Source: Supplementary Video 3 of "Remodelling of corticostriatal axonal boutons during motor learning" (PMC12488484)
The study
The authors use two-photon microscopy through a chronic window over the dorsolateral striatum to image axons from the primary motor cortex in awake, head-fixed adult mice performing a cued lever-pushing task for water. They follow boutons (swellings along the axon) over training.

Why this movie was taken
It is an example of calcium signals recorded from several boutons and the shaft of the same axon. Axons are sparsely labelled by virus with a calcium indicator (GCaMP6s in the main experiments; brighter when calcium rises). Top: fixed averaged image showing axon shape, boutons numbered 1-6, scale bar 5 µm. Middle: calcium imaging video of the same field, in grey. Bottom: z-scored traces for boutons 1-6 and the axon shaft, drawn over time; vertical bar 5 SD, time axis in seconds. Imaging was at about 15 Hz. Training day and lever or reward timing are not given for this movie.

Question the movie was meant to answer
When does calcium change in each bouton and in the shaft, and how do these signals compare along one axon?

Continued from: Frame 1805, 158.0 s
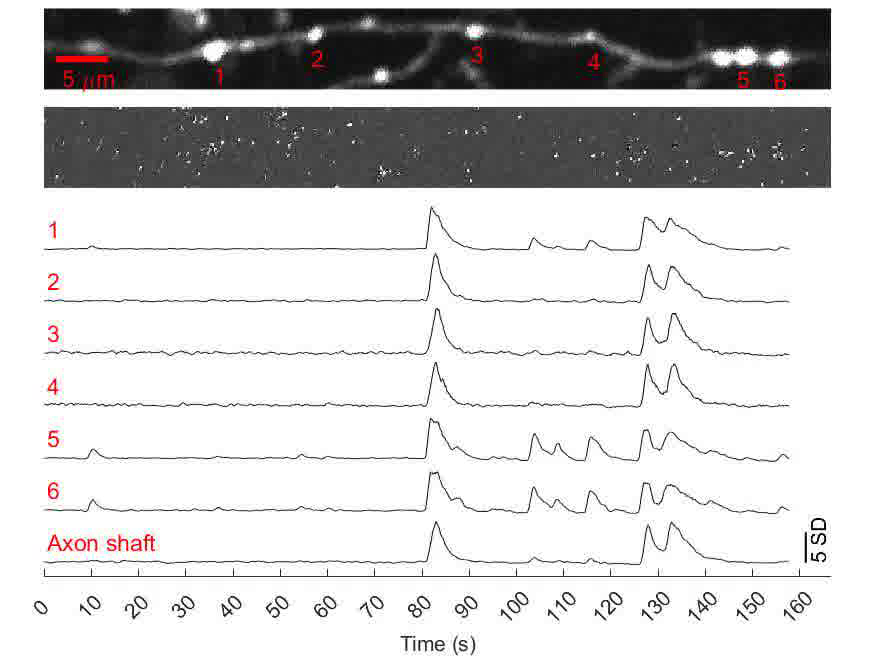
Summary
A motor cortex axon carries spikes into the striatum, where calcium entry at boutons triggers glutamate release. GCaMP6s reports that entry slowly, so each transient probably sums one or more spikes. On the trace clock, a crossing fibre was strongly active for the first 25 s, but the numbered axon was mostly quiet until 80 s, with small events in boutons 5 and 6 near 10, 37, 54 and 60 s; bouton 1 clearly joined only at 10 s. At 81-83 s all six boutons and the shaft rose to about 6-7.7 SD, probably during a dense burst, then cleared over several seconds. Boutons 5 and 6 rose again near 88 s. Intermediate events near 104, 109 and 116 s were strong in boutons 5 and 6, smaller in bouton 1, and weak or absent elsewhere. A double whole-axon event peaked near 127-128 and 133 s. Boutons 5 and 6 rose again near 141 s, and a small event involving 5, 6 and 1 came near 156 s. Calcium returned near baseline between episodes.

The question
The movie answers this partly. Timing and relative patterns are clear: large events involve every bouton and the shaft (frames at 89.0 and 158.0 s), whereas smaller ones appear in boutons 5 and 6, sometimes with bouton 1, while 2-4 and the shaft stay nearly flat (59.9 and 128.9 s). Boutons 5 and 6 match closely throughout, as does the unnumbered swelling beside 5. In both bursts that began from rest, they led boutons 2-4 and the shaft by about 0.4 s, far too long for conduction. Signals along one axon are therefore shared during strong activity but uneven during weak activity. The cause remains open: z-scores hide absolute calcium, spikes were not recorded, and detection may differ between sites. Release and any link to lever or reward cannot be judged.

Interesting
1. The most responsive boutons (1, 5, 6) sit at opposite ends, with weak responders between. They may have more calcium channels or weaker presynaptic inhibition; elsewhere, single-spike calcium varies more than tenfold between boutons of one neuron [PMC6664352]. The pattern is clear, the cause uncertain: these boutons also look brightest in the averaged image, so detection may contribute. Test: evoke known spike numbers and compare calcium with a glutamate sensor.

2. Relative responses change. Boutons 5 and 6 fell from 6.2-6.6 SD at 82 s to about 4.3 SD at 133 s, while bouton 4 and the shaft nearly regained their peaks; bouton 1 stayed higher between the paired peaks. Local modulation or different clearance could explain this, although a baseline drift of about 0.5 SD in 5 and 6 accounts for part of it. Confidence is moderate. Test: repeat identical spike trains while blocking GABA-B or other presynaptic receptors.

3. The crossing fibre passes straight across the numbered axon and beyond it. It was most active alone (most of the first 25 s, and again at 71-74 s) and silent during the bursts at 127 and 133 s, so it is very probably a separate axon. Modest overlaps near 10, 37, 82 and 116 s may reflect common cortical drive. Test: reconstruct the crossing in three dimensions.

